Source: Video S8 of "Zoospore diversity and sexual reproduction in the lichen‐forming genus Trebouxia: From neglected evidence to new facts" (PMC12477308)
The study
The authors grow four Trebouxia species without their fungal partner and follow the flagellate (swimming) cells live by light microscopy, to learn how they behave, what becomes of them and what role they have in the life cycle. Electron microscopy and gene searches complement the films.

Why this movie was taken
It is one of the live recordings of unfixed flagellate cells, here of Trebouxia vagua, isolated from the lichen Bagliettoa marmorea. A drop of algal suspension was placed on a thin layer of solid Bold's Basal Medium on a slide, without a coverslip, so that the swimming cells stay within a small area. It is a single-panel, transmitted-light colour recording with no stain or fluorescent marker; the colours are those of the cells themselves. The bar is labelled only "200pixel", so its real length is unknown. No clock is printed and the frame interval is not given; many frames are repeats. The frames carry no species label; the identification rests on file number and caption.

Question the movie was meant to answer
How do the flagellate cells behave, do they interact with one another, and if so, how?

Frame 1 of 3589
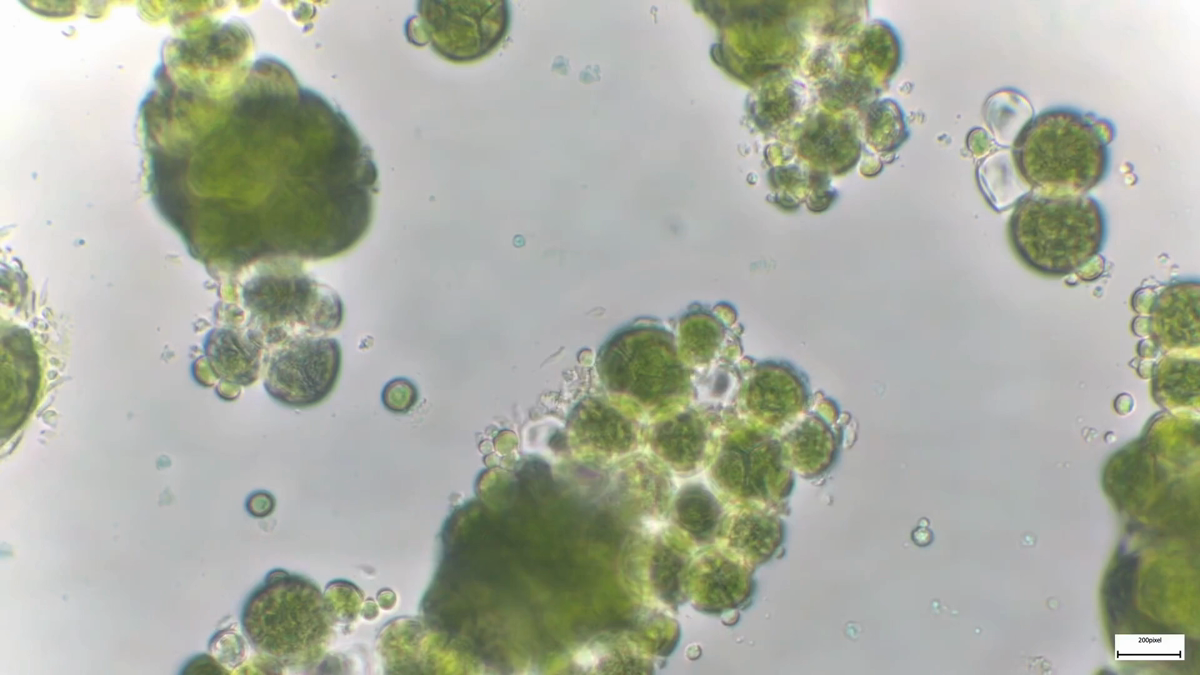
Trebouxia vagua is growing here without its fungus as clumps of walled, non-swimming cells, each normally filled by one large lobed chloroplast, whose chlorophyll provides the natural contrast. In Trebouxia, a mature cell divides its contents inside the mother wall, which then opens to release either walled, immobile spores or naked cells with two flagella. The swimmers may settle, round up and build a wall, acting as zoospores, or they may pair and fuse as gametes. Sexual fusion has long been suspected in this genus, so the film asks whether the swimmers merely disperse or also seek each other out.

The culture contains several stages at once. Large cells have dense, textured chloroplasts, and a few show internal partition lines, probably daughter cells forming within a sporangium. Clear, collapsed envelopes beside two large cells look like emptied mother walls, suggesting that release has already occurred. Much smaller pigmented cells cling to the clumps or lie alone in the liquid; these could be young walled spores or settled swimmers. The best candidate flagellates are pale, slender, tapering cells: several fringe a walled cell that is partly out of view (the border cell), and a few lie off the central clump. No flagella are resolved, and one frame cannot show swimming or distinguish pairing from chance contact.

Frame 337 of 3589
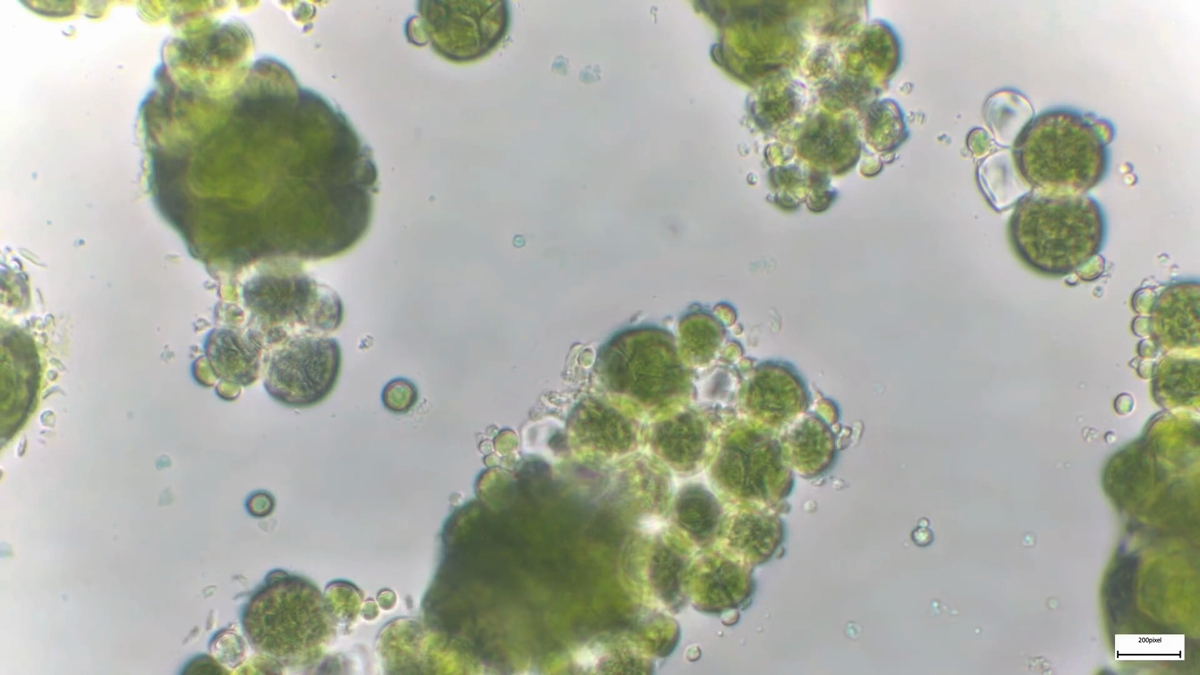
Two flagellates very probably fuse in this interval. Beside the large top cell of the central clump, slender cells swim in to a small round walled cell. From about frame 121 to 157 two of them lie there joined at one end, their tapered free ends pointing the same way. By 169 a single broad body with grainy contents wraps around the walled cell, and no partner is seen to leave. It then stays, shortening. In the related T. angustilobata, filmed in the same study, gametes joined by their rear ends make a similar bent, two-tipped figure. Membranes and nuclei are not resolved here, so one cell spreading over another is not excluded.

Other flagellates are now recognisable by their movement: small, pale, elongated cells keep changing position and orientation along the central clump and the border cell, while the large walled cells stay put and look unchanged. This shape fits the naked, wall-less swimmers known in Trebouxia; their pallor probably reflects a small, thin chloroplast. Along the border cell, slender cells lie nearly parallel and then part, so not every contact leads to joining.

The open liquid remains nearly empty. The swimmers may have been released nearby recently, be attracted to the clumps, or be held in deeper liquid around them. No sporangium visibly opens.

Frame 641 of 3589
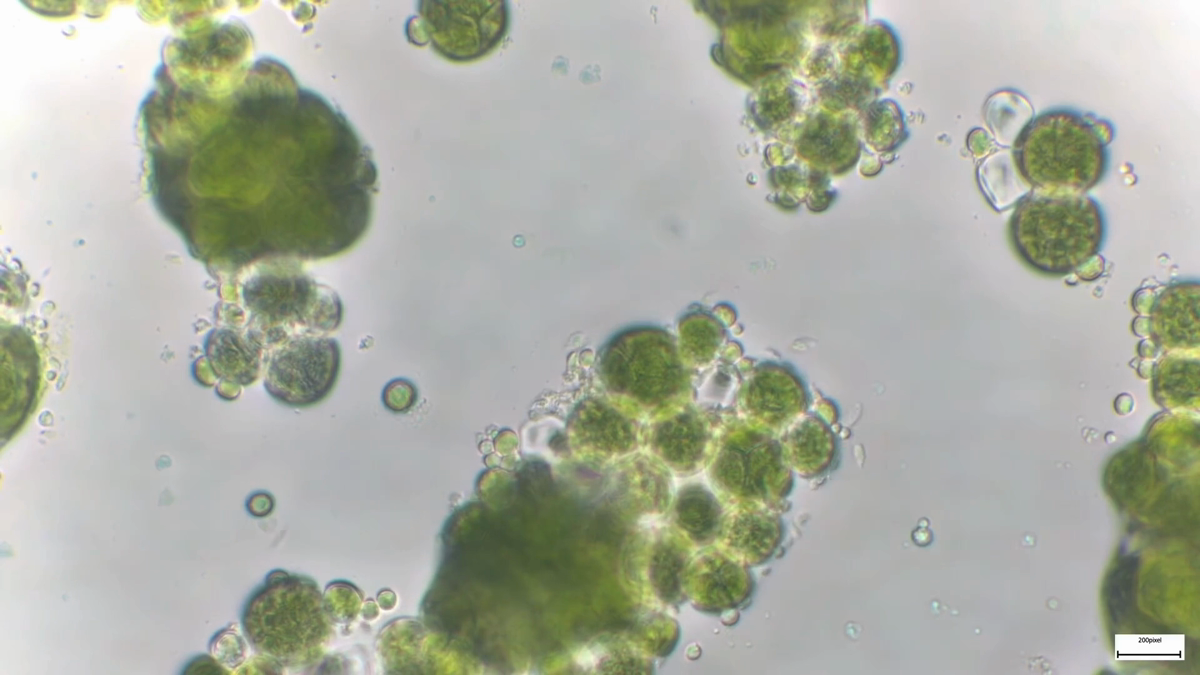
The flagellates keep swimming but remain tied to the clumps, and the probable fusion product has settled. The broad body beside the small walled cell stays exactly there and becomes shorter and more compact, as a cell does when it stops swimming and begins to round up.

Around the central clump, pale, elongated cells turn up at new places and angles in nearly every view, often lying along the walls of the large cells, while almost none enter the open liquid. Because they are moving yet do not spread out, recent release alone now explains their distribution less well. They are more probably held at the margins, by attraction to the walled cells, by swimming along surfaces, or by the deeper liquid there; the film cannot yet separate these. At the border cell, one slender swimmer comes to a small round cell and parks beside it, pivoting with its tapered end outward but not leaving.

Two swimmers lie close together briefly above a large cell but are no longer there at the end, so this looks like a passing encounter, not fusion.

In a clear pocket among the walled cells, one shaded area stays fixed while small dark bodies move across and around it. They may be swimmers inside an emptied wall or beneath it. The large cells are unchanged, and none visibly releases swimmers.

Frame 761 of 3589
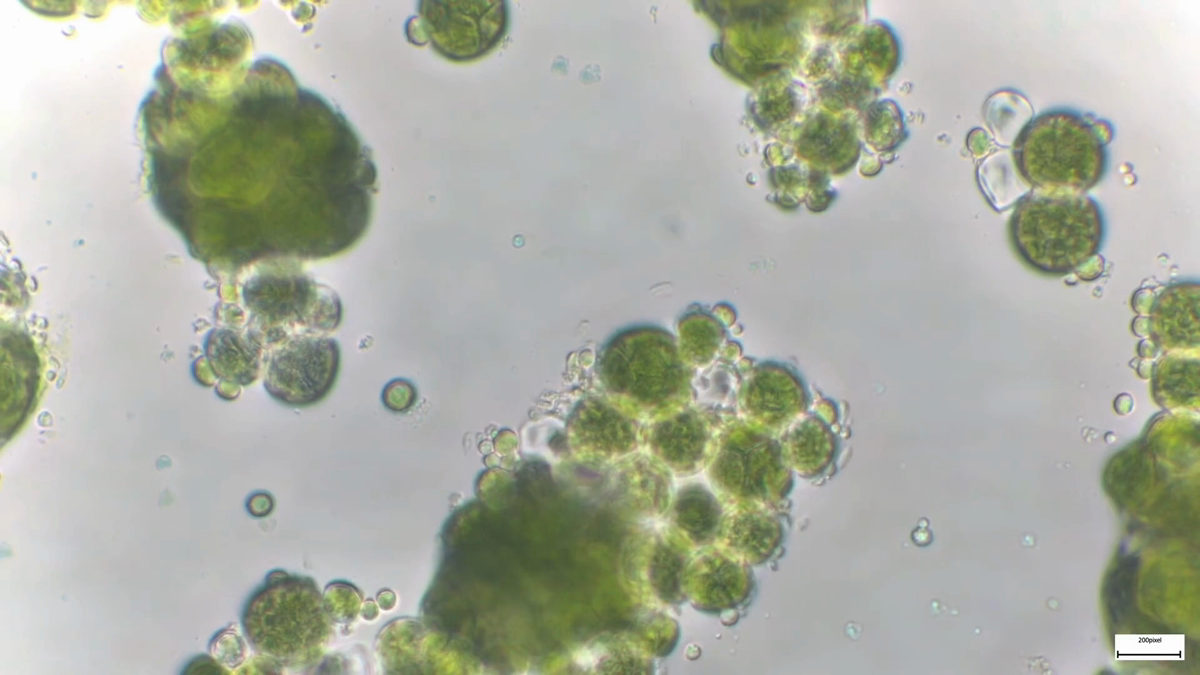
The flagellates are still patrolling the edge of the central clump without dispersing. Slender, pale cells appear in turn above the top cells, along the outer flank and beside the lower cells, changing angle each time, yet open liquid farther out stays almost empty. Several swim clear of the walls by about their own length or more, so sliding along a surface cannot fully explain why they stay. Attraction to the walled cells, or a deeper rim of liquid held around the clump, fits better, though neither is tested here.

Most swimmers are solitary. Above the settled, probably fused body, two slender cells come together around frames 733–751 and may touch, but no second pair stays joined. The settled body itself keeps its place, as does the swimmer parked at the border cell.

In the clear pocket, two small dark bodies are plainly separate from each other: they drift apart, one to each side, beneath a shaded area that does not move. This strengthens the idea of motile cells there, perhaps in an emptied mother wall. The large walled cells remain unchanged.

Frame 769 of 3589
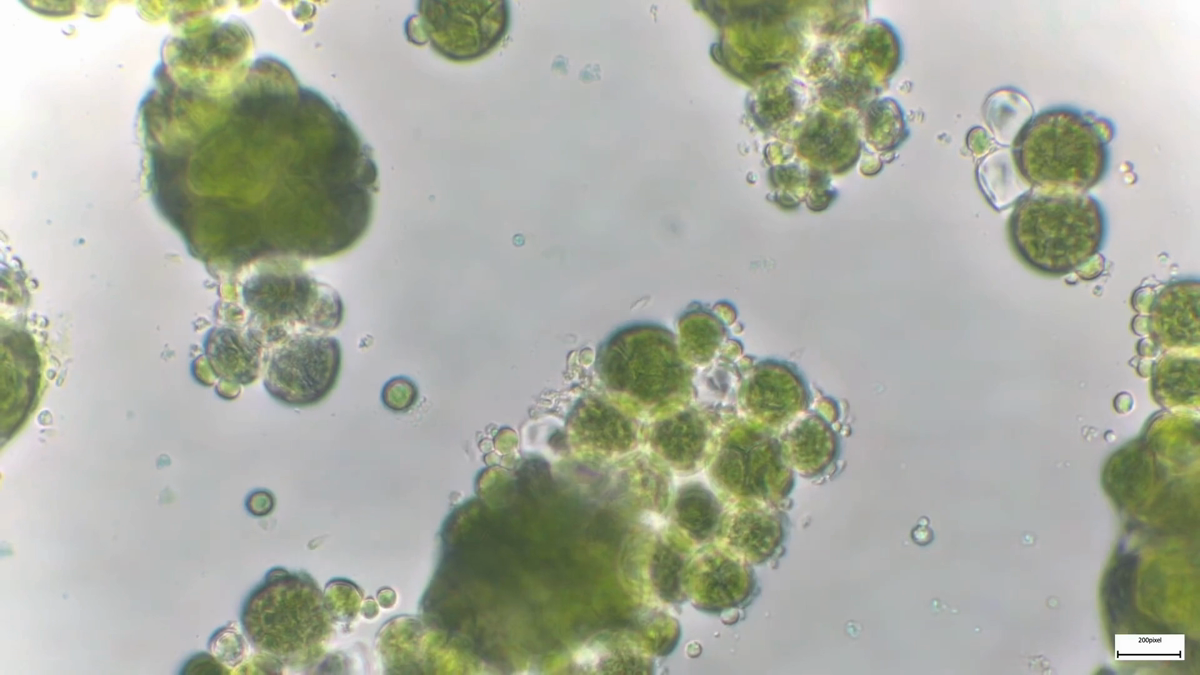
Over this short step the flagellates keep swimming, mostly as single cells near the walled clumps. Above the top of the central clump, one slender cell has moved about its own length and tilted more steeply. Other pale cells have appeared or shifted beside the clump's upper and lower outer flank, probably by swimming in and out of focus. Neighbouring walled cells stay still, so these are independent movements rather than drift of the liquid.

A faintly pigmented, elongated cell also appears in the liquid between an isolated round cell and the lower-left clump. If it is a swimmer, confinement to the clump edges is loose, and some cells may cross between clumps.

In the clear pocket, the body that had been at one side has lengthened and now reaches toward the other, beneath the fixed shaded area. Two motile cells meeting would look like this, but so would one passing over the other; it does not show fusion. No lasting pair forms among the free swimmers, and no walled cell opens.

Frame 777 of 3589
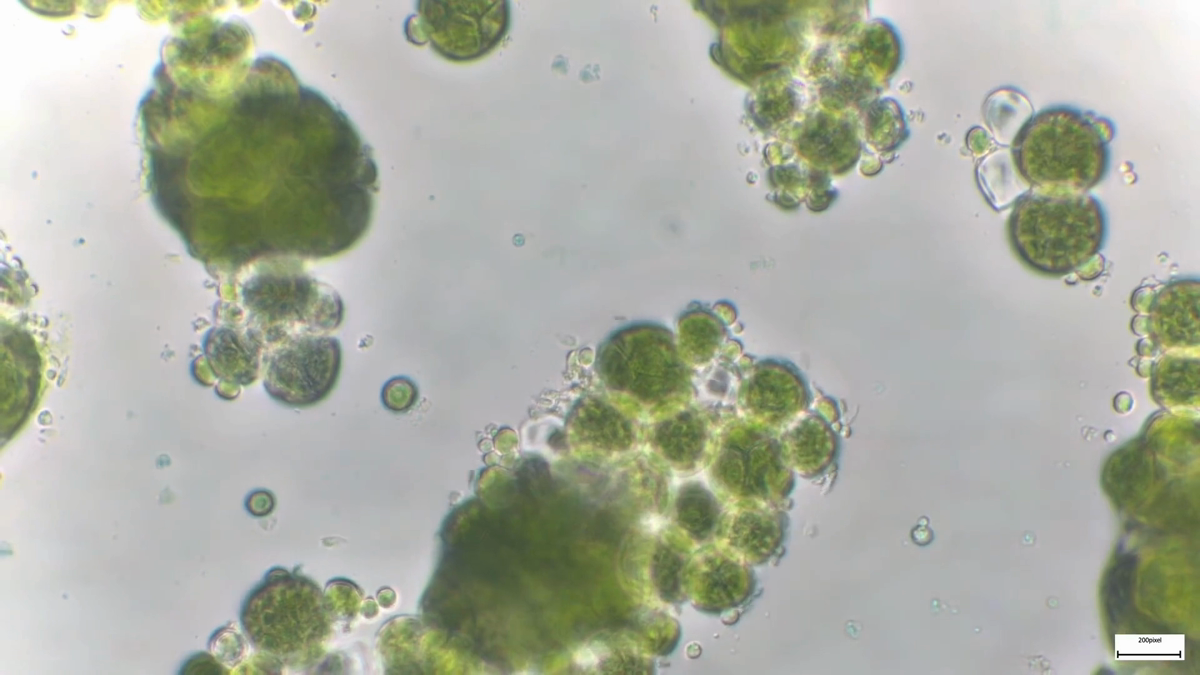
The flagellates keep swimming singly, and at least one is crossing open liquid. The faintly pigmented, elongated cell between the isolated round cell and the lower-left clump has moved roughly its own length toward the central clump and swung from oblique to nearly level. The round cell beside it has not moved, so this is very probably active swimming rather than drift, which strengthens the view that confinement to the clumps is loose.

The slender cell above the top of the central clump is gone from that spot, having swum off or left focus. Along the outer flank, several slender cells now lie at different angles near the small walled cells. A very thin, curved line appears there briefly, perhaps a flagellum or a flattened cell seen edge-on. Their crowding raises the chance of contact, but no joined pair can be followed.

In the clear pocket, the two dark bodies now overlap as one broad patch beneath the fixed shade; whether they touch or merely lie at different depths is not resolved. The clear envelopes and large walled cells are unchanged.

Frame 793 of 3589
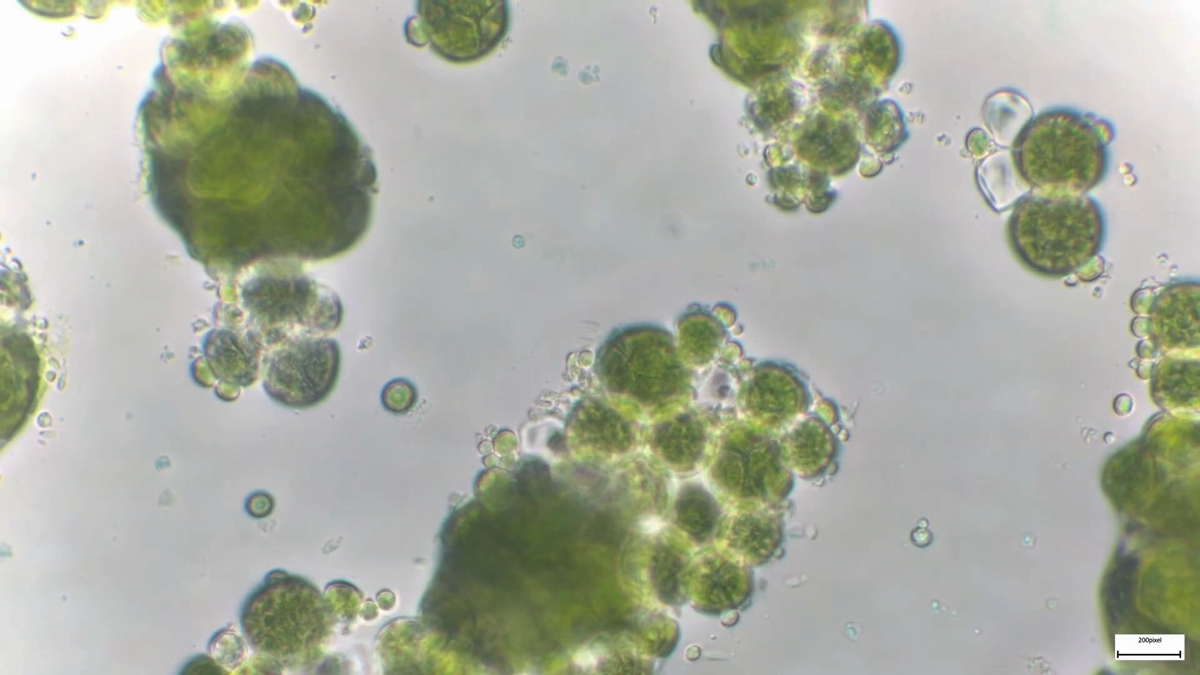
The flagellates are venturing farther into the liquid, and more than one now uses the gap between the isolated round cell and the lower-left clump. Two slender cells are visible there, separated by roughly a body length or more. The leading one carries on steadily past the lower-left clump toward the dense part of the central clump, so a single swimmer makes the whole crossing. The second stays behind, oblique, above the lower-left clump. They come near each other without joining.

Around the central clump, the slender cells crowding the upper outer flank have thinned out, while pale bodies now lie just off the lower flank and another elongated cell lies beneath the clump. Swimmers therefore seem to leave and revisit the margin, consistent with loose retention or attraction rather than attachment.

In the clear pocket, one compact dark body now lies beneath the fixed shade where two overlapped before; the other may be hidden by it or out of focus. The walled cells remain closed and still, and no lasting pair forms among the free swimmers.

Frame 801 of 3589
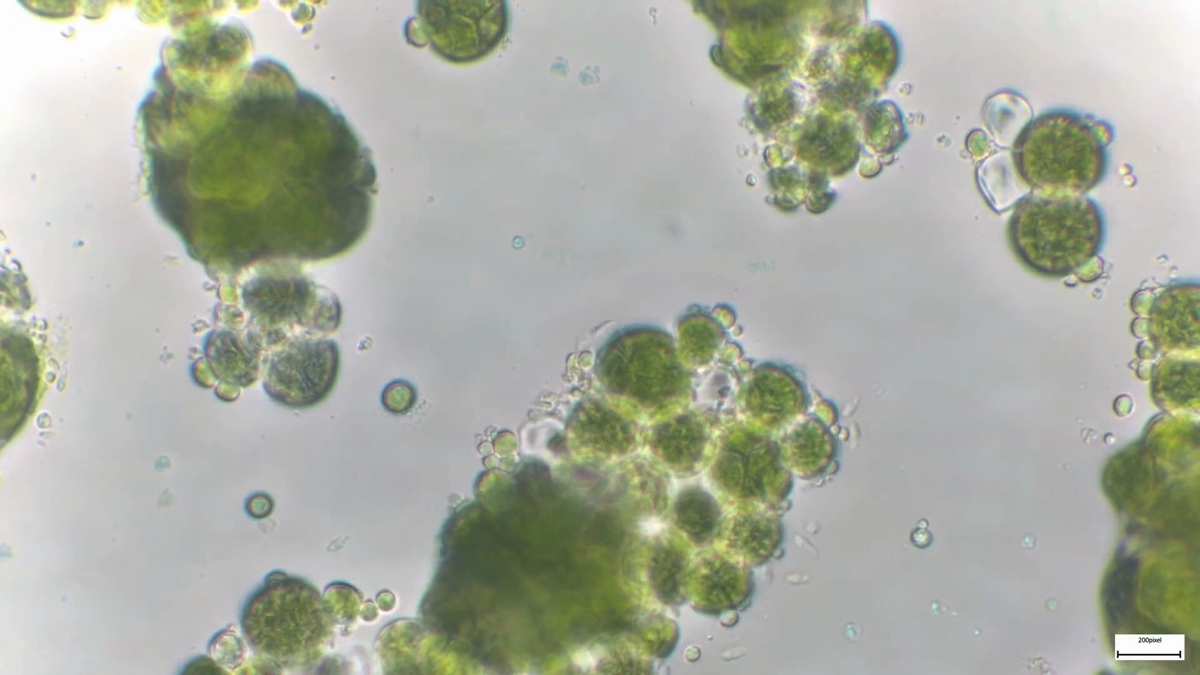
The flagellates keep leaving and returning to the central clump's margin, so the thinning of its upper outer flank was only momentary. Two slender cells briefly reappear there, end to end but separate, and are much less distinct by the end. Above the top cell, a slender swimmer now lies more steeply against the curved wall. The elongated cell beneath the clump has gone from its place, having swum off or left focus.

Off the lower flank, a third pale body has joined the two seen before. A rounder one and an elongated one lie less than a body length apart, yet keep separate outlines. This is a close approach, with no sign of fusion, and the rounder form may simply be a swimmer seen end-on.

The oblique cell in the gap near the lower-left clump has barely shifted, so it may be pausing. The dark material in the clear pocket remains inside, and the walled cells stay closed.

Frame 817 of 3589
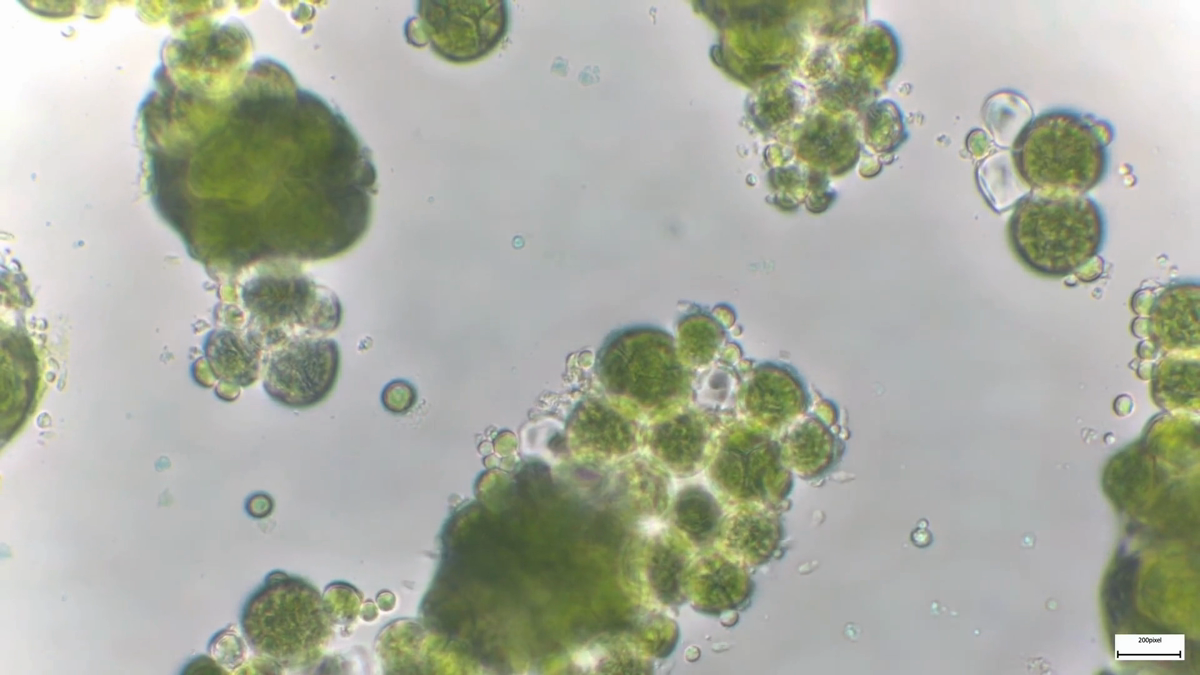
The flagellates are working their way along the central clump's margin, which makes loose retention look more like swimming around the walled cells than hovering in place. The slender swimmer above the large top cell seems to level out over its wall, then pass to the smaller neighbour, where a pale body lies at the end. Down the outer flank, the slender cells leave the upper walled cells while another appears farther down.

Off the lower flank, two elongated cells briefly lie nearly parallel, less than a body width apart. Later one remains in clear view and another body lies nearer the walls, so they probably separated, although a swimmer leaving focus cannot be excluded; fusion is not shown. The rounder body nearby lengthens, supporting an end-on view of a turning swimmer.

The oblique cell near the lower-left clump has left its place, so any pause was brief. Dark material remains in the clear pocket, and the walled cells stay closed.

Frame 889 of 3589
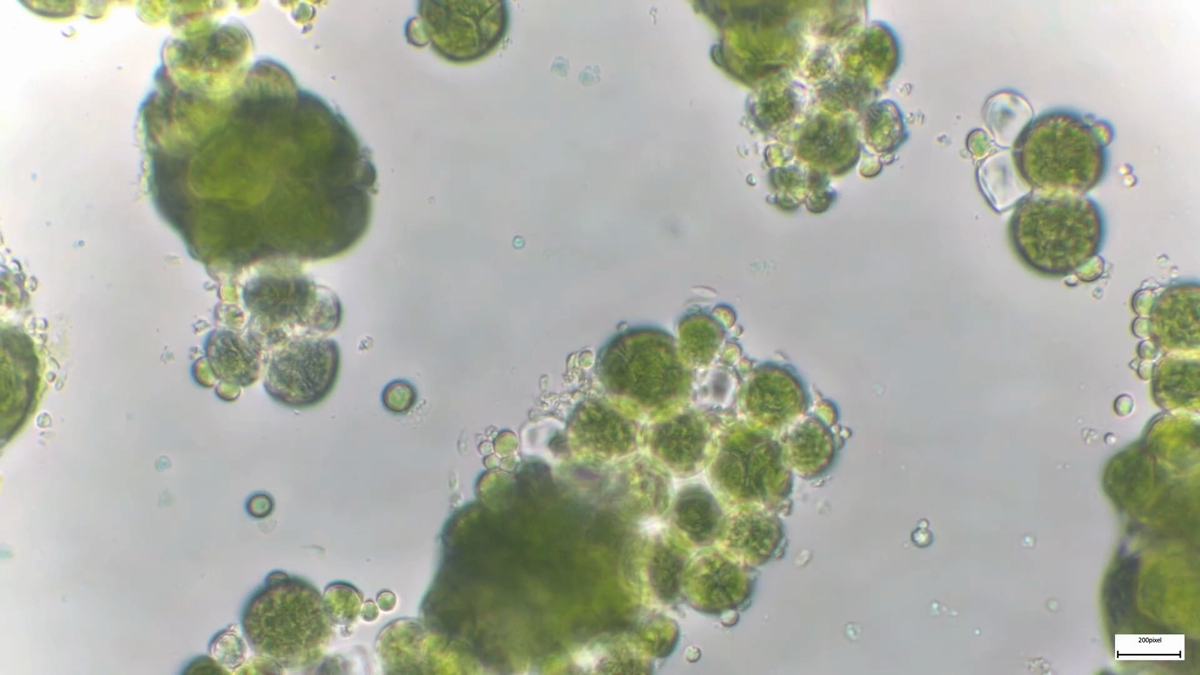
The flagellates now circulate along both flanks of the central clump, so its whole accessible margin, not one favoured side, holds swimmers. On the flank carrying the clear envelopes, one slender cell can be followed as it curves down from the large top cell's shoulder, around the settled, probably fused body, and stands upright just beyond it at the end. Another swimmer, seen end-on, rests against the large top cell's wall. Above the smaller top cell, a steeply tilted swimmer is followed by a nearly level one, probably a single cell curving over the wall. These wall-following approaches fit active patrolling, perhaps guided by chemical cues from the walled cells, although a deeper rim of liquid could also hold swimmers there.

Off the lower flank, the close group has dispersed, leaving one clear, rather rounded body. Separation or focus loss explains this at least as well as fusion, and no joining is seen. In the clear pocket, a dark body passes over the fixed shade and out to the pocket's other side, so it moves freely within. No walled cell opens.

